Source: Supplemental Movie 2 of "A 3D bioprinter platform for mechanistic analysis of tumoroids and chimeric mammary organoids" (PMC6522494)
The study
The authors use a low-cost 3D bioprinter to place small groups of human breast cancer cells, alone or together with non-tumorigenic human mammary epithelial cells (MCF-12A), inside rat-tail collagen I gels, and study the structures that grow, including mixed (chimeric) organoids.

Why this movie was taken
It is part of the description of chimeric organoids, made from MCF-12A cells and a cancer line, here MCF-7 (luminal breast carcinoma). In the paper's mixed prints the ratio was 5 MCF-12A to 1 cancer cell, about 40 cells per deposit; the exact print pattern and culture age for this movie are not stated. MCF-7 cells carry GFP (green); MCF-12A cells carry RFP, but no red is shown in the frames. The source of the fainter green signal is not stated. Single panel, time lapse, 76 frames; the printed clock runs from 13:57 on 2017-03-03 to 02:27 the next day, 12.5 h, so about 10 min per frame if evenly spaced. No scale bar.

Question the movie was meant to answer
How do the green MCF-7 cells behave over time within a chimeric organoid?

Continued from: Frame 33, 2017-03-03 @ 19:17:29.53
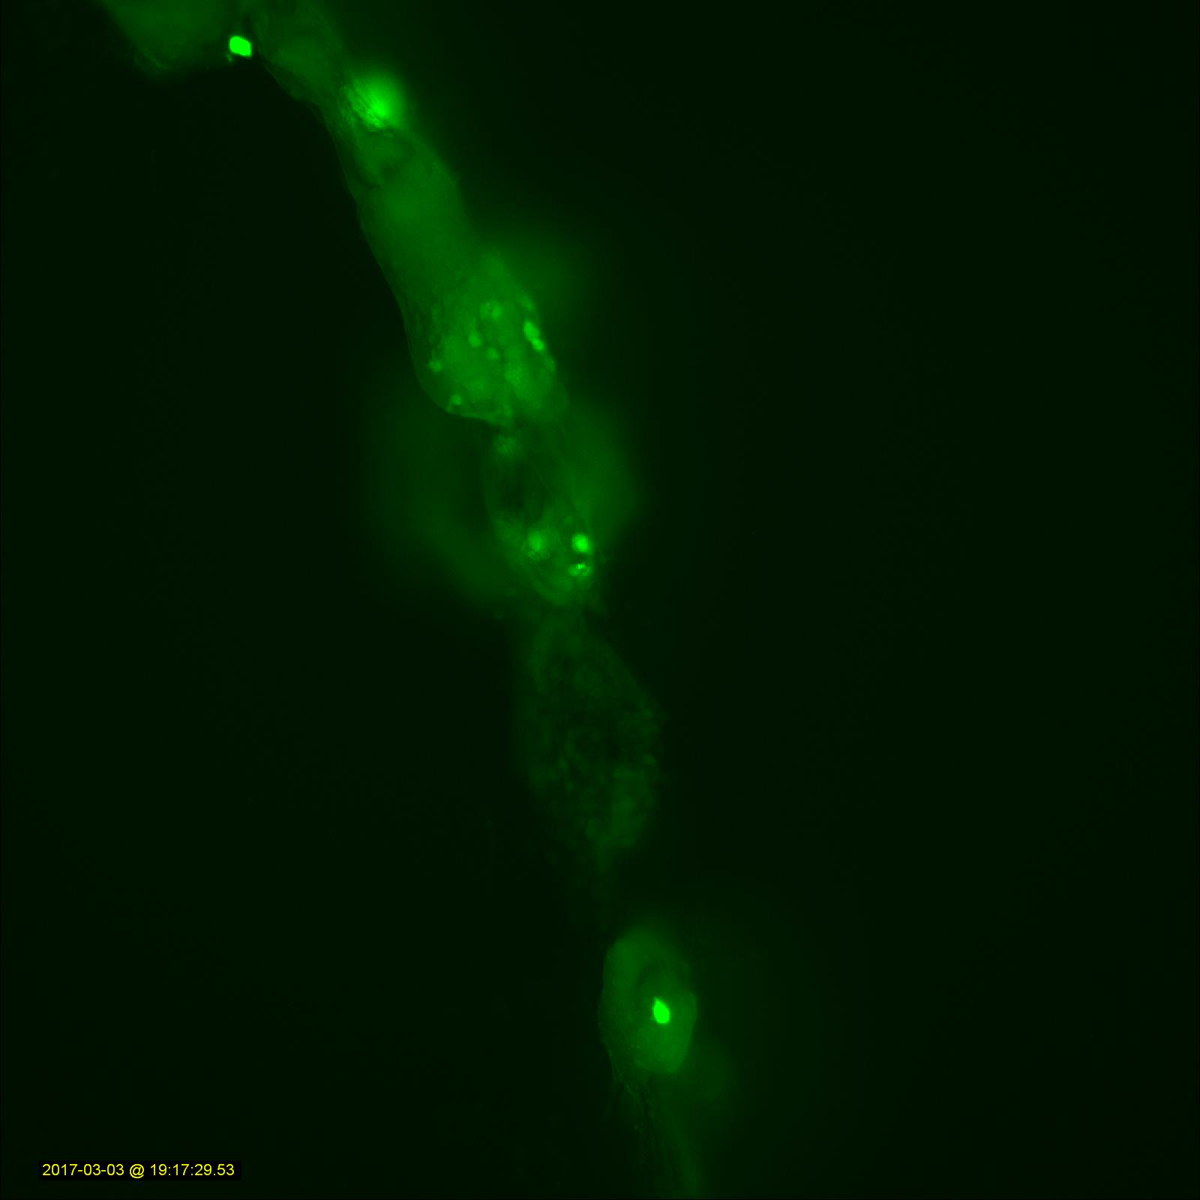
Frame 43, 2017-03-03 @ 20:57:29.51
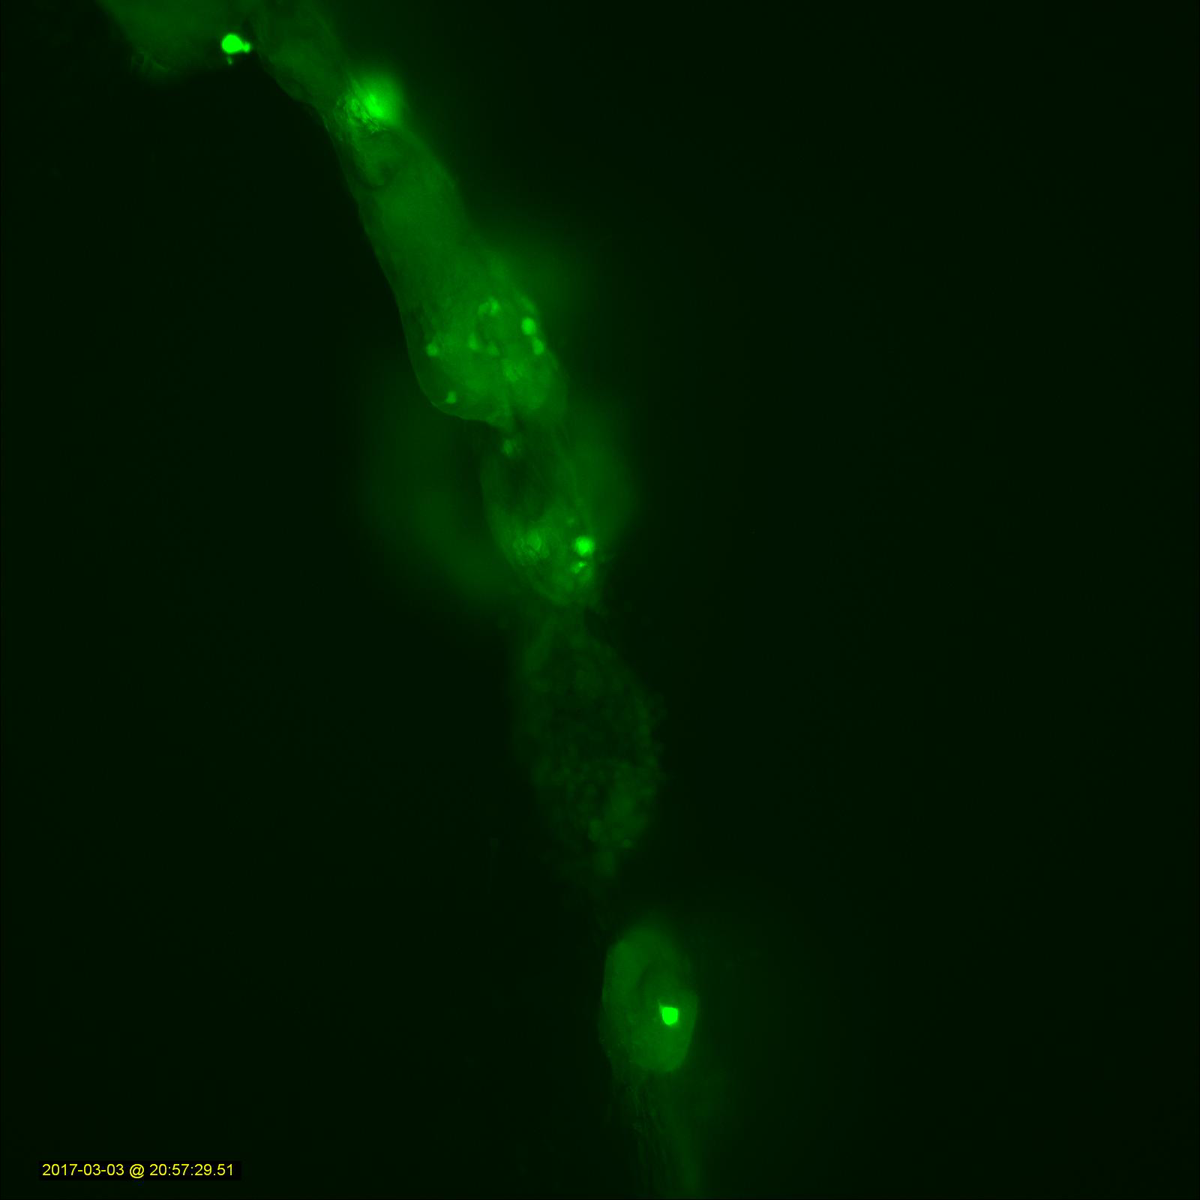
The compact patch of MCF-7 cells has largely stopped advancing and is now remodelling in place. Its bright knob stays put and lengthens slightly, while a looser, swirled GFP texture spreads from it across the host toward the opposite flank. The earlier gathering was therefore not simply one-way: cells may be intercalating or spreading over neighbours, although rolling could also bring another face into focus. The rounded dim body below keeps its place.

In the spotted body, a small focus on the flank facing away from the bright marginal streak climbs the chain by a little over its own width, while the central foci hardly move. It sat flattened against the margin hours ago and has since rounded up and been climbing slowly, so this is sustained displacement along the flank, by crawling or by a shared flow of the tissue. The marginal streak resolves into separate spots that stay aligned, consistent with adhering cells loosening contact again.

Farther down, the upper member of the pair rounds up as the lower dims and looks fragmented, which may be cell breakdown or movement out of focus. The dimmer cluster beside them spreads rather than continuing toward them. The lowest body's focus compacts and shifts slightly toward one side within its stationary host. The uppermost focus rounds up with a small side lobe, possibly a bleb, protrusion or attached fragment; division is not shown. No cell visibly crosses a bridge.

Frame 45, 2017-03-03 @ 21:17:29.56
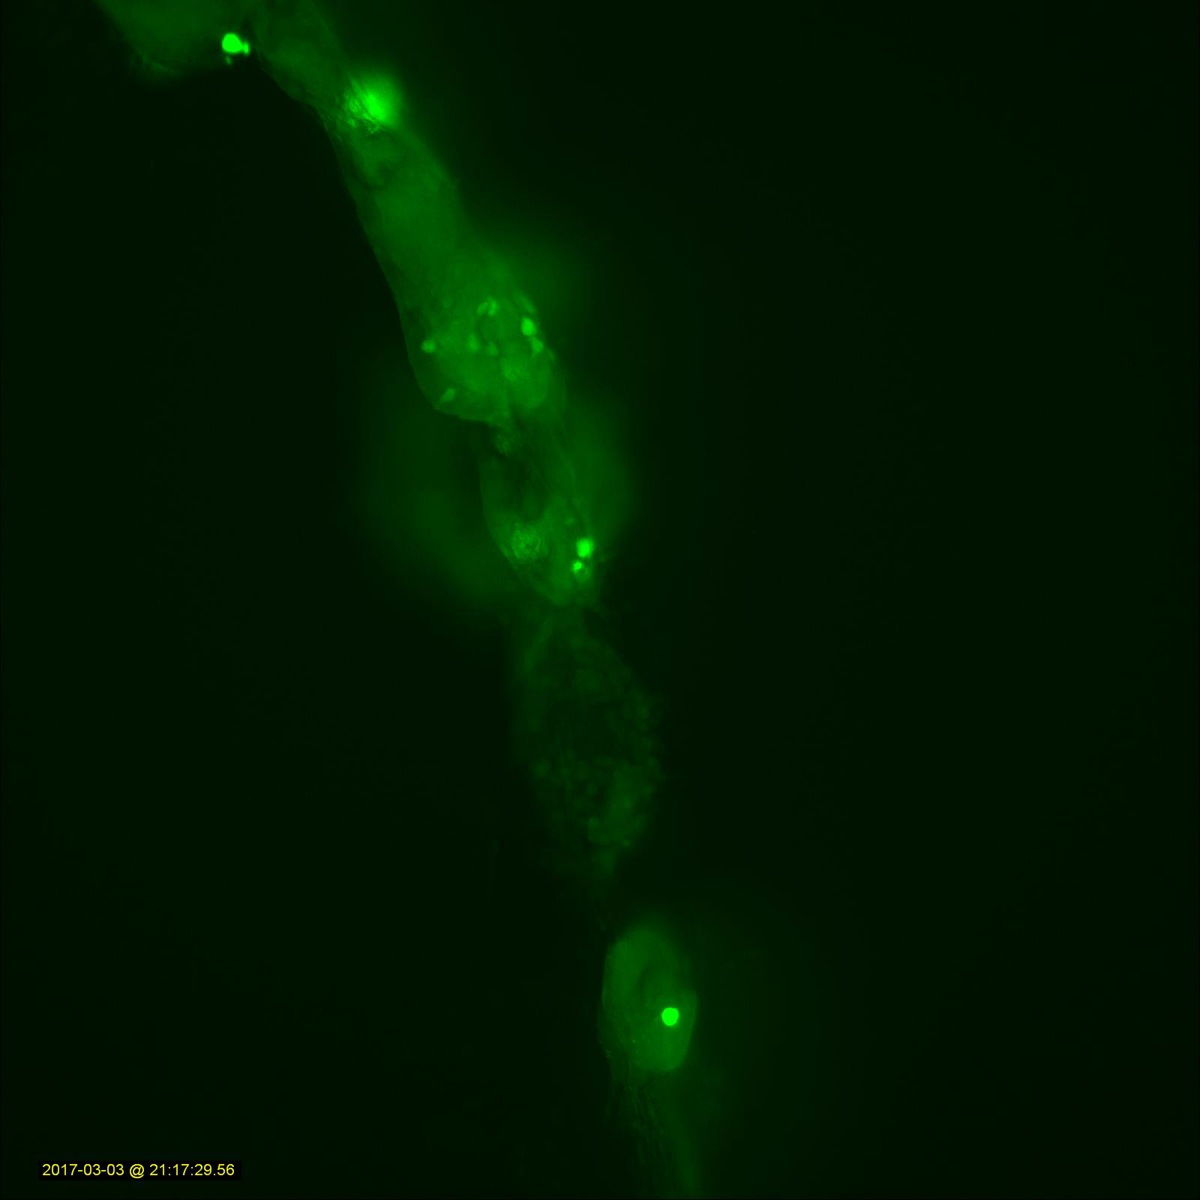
The MCF-7 cells of the compact patch keep their territory over these 20 minutes and only their fine texture changes. Some curled strands beside the bright knob look straighter, but the spread GFP does not draw back, the knob stays in place and the smooth body below barely changes. Cells may be shifting contacts or shape within the patch, though a small roll in depth could also realign the texture.

In the bridge below the spotted body, the small textured GFP cluster that had stayed there since the start dims noticeably and edges up the chain toward the spotted body's tip. It may be moving toward that body, or simply leaving the focal plane.

In the lower pair, the dim, fragmented-looking member becomes a single compact, bright focus beside its neighbour. This recovery weakens my earlier suggestion of cell breakdown and favours reshaping or a return into focus. The dimmer cluster in the same host edges away from the pair and tightens, so the cells there are not steadily converging.

The spotted body's marginal cells stay aligned. The lowest body's focus rounds up without travelling, consistent with reshaping.

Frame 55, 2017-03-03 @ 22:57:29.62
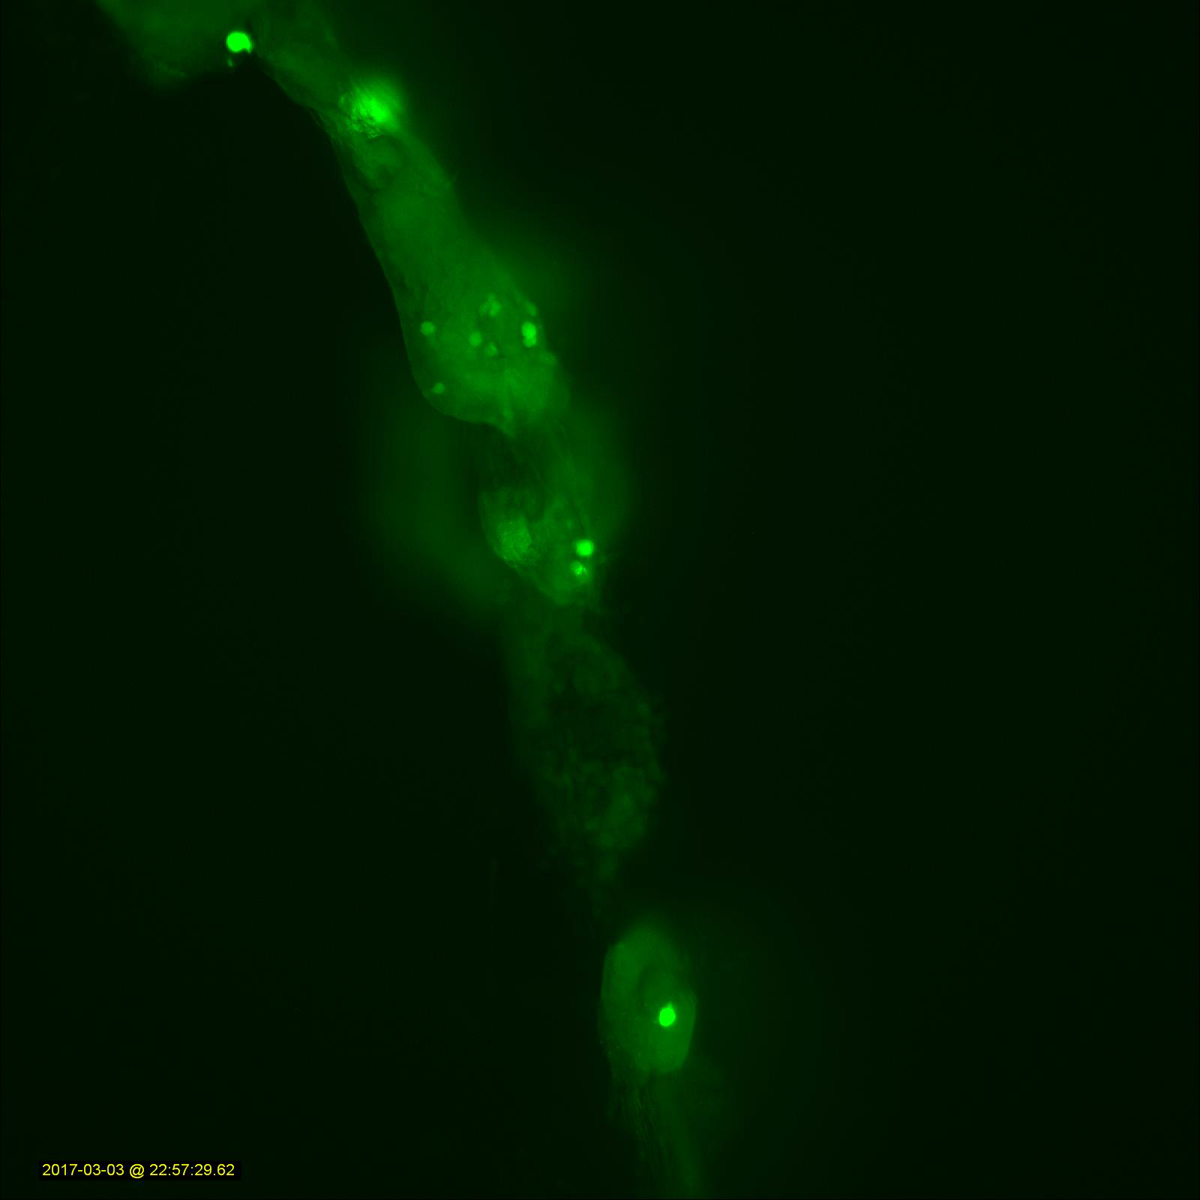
The MCF-7 cells of the spotted body keep moving within a nearly stationary host. On the flank facing away from the bright marginal pair, the upper focus climbs the chain by about one and a half of its own widths, faster than before, and a lower one starts to follow; central foci and the marginal pair move much less. Gel drift cannot produce this difference. Cells probably slide past one another while staying attached, or are carried by moving MCF-12A neighbours; partial tissue rotation is possible but unproven. The marginal spots again round up together, then become two-lobed, without dispersing.

The textured cluster in the bridge below slips up to the spotted body's tip and is no longer distinct within half an hour or so. Its cells may have joined that body, moved behind the tip or gone out of focus; this is the movie's closest candidate so far for passage along a bridge, but arrival inside is not seen.

In the compact patch, strands curl into loops beside the knob, probably from fluctuating tension or a small roll in depth. The dimmer cluster farther down first tightens into a swirled ball and shifts away from the bright pair, then stops travelling and loosens. The lowest focus briefly extends a projection upward, then withdraws it and recompacts, which favours a live, protruding cell.

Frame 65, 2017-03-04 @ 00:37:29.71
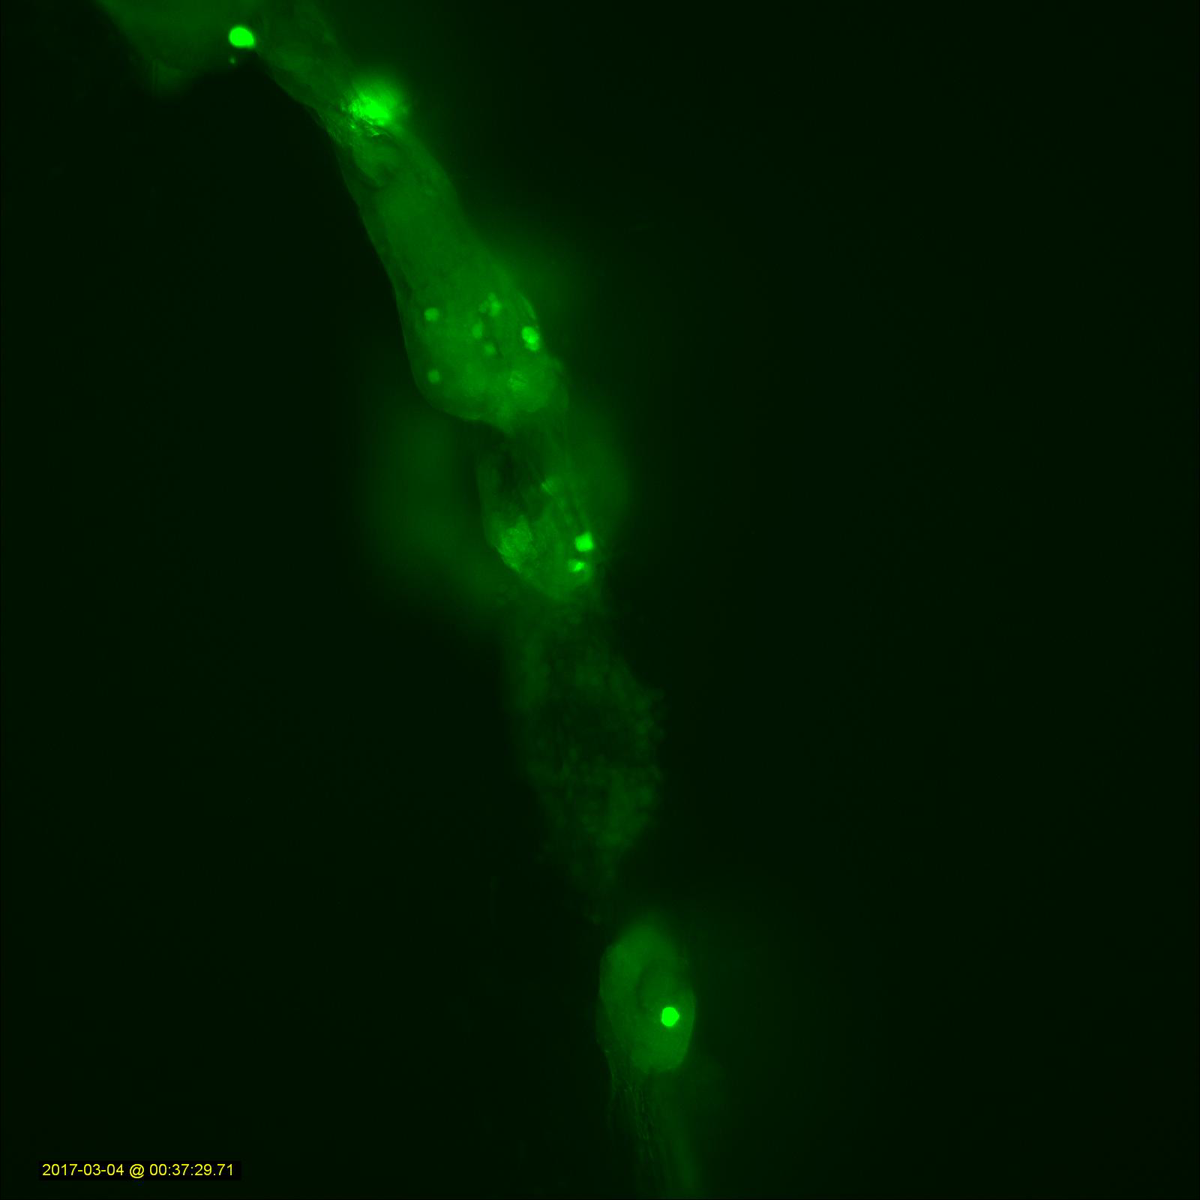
The MCF-7 cells of the spotted body continue their movement, which now looks more like a partial turn. Foci along the flank facing away from the marginal pair advance up the chain, the upper one early before it stalls and the lower one more steadily; the marginal pair slips slightly the other way, while the host outline barely moves. Since leaving its starting margin the upper focus has travelled about five of its own widths, roughly half the body's length, at somewhat under one width an hour. This opposition favours cells circulating together, probably with MCF-12A neighbours, over simple drift. Foci at the centre and toward the upper end hold their places, so the tissue shears more than it turns as a unit, at least in this focal plane. The marginal pair rounds up and then becomes two-lobed again, still in contact.

In the compact patch, the curled loops flatten against the bright knob, which broadens and leaves small spots at its edge. Cells are probably recompacting, although a change of depth could contribute.

In the host below, the swirled cluster loosens along the margin, and a second dim patch becomes distinct above the bright pair, either by spreading or by coming into focus. The lowest focus again rounds up in place. No cell visibly crosses a bridge.

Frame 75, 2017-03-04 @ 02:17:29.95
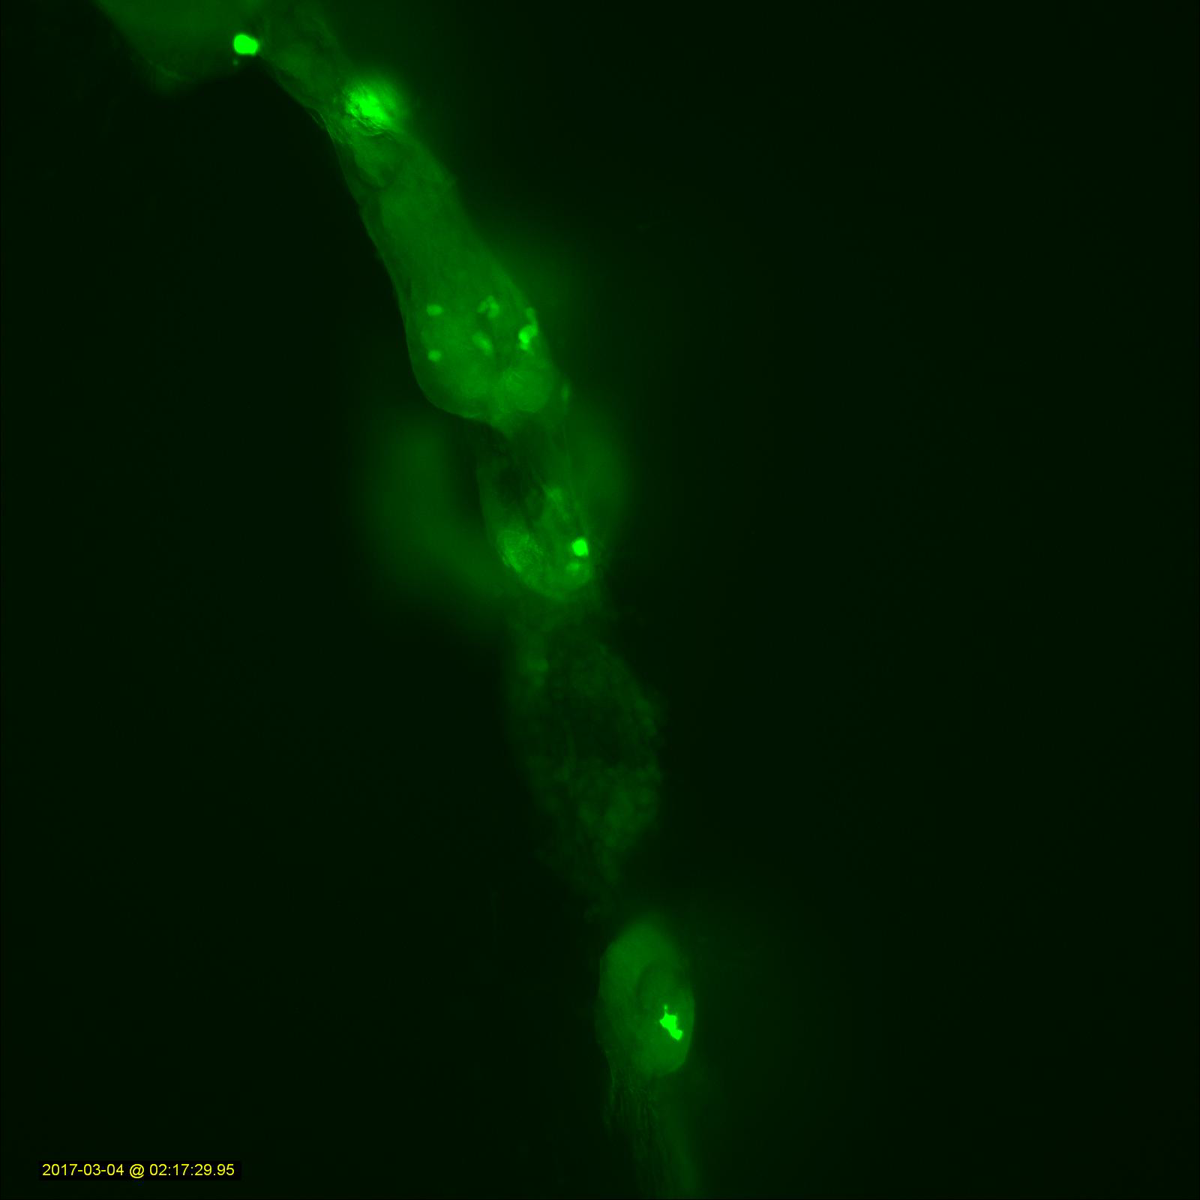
The MCF-7 cells of the spotted body keep flowing past one another in a host whose outline barely moves, but not as a rigid rotor. On the flank facing away from the marginal pair the lower focus climbs by more than its own width while the upper one hardly advances, so their gap narrows. On the opposite margin, below the marginal pair, a faint focus dims, reappears and slides down the chain by about two of its own widths, at least as far as the lower focus climbs. If it is the same cell throughout, this counterflow is the clearest support yet for circulation with neighbour exchange, probably shared with MCF-12A cells. Two central foci join into one elongated body, and the marginal pair stays round for most of the interval before becoming two-lobed.

The lowest body's focus stays round at first, then abruptly, at about 01:37, becomes lobed and jagged without leaving its place. It has extended and withdrawn projections before, so renewed protrusion is likely, but blebbing or early fragmentation could look the same; division is not resolved.

In the lower pair, one member dims early while its neighbour stays bright. Having recovered once before, it may simply have left focus. The compact patch stays put as its lower edge rearranges into arcs. No cell visibly crosses a bridge.

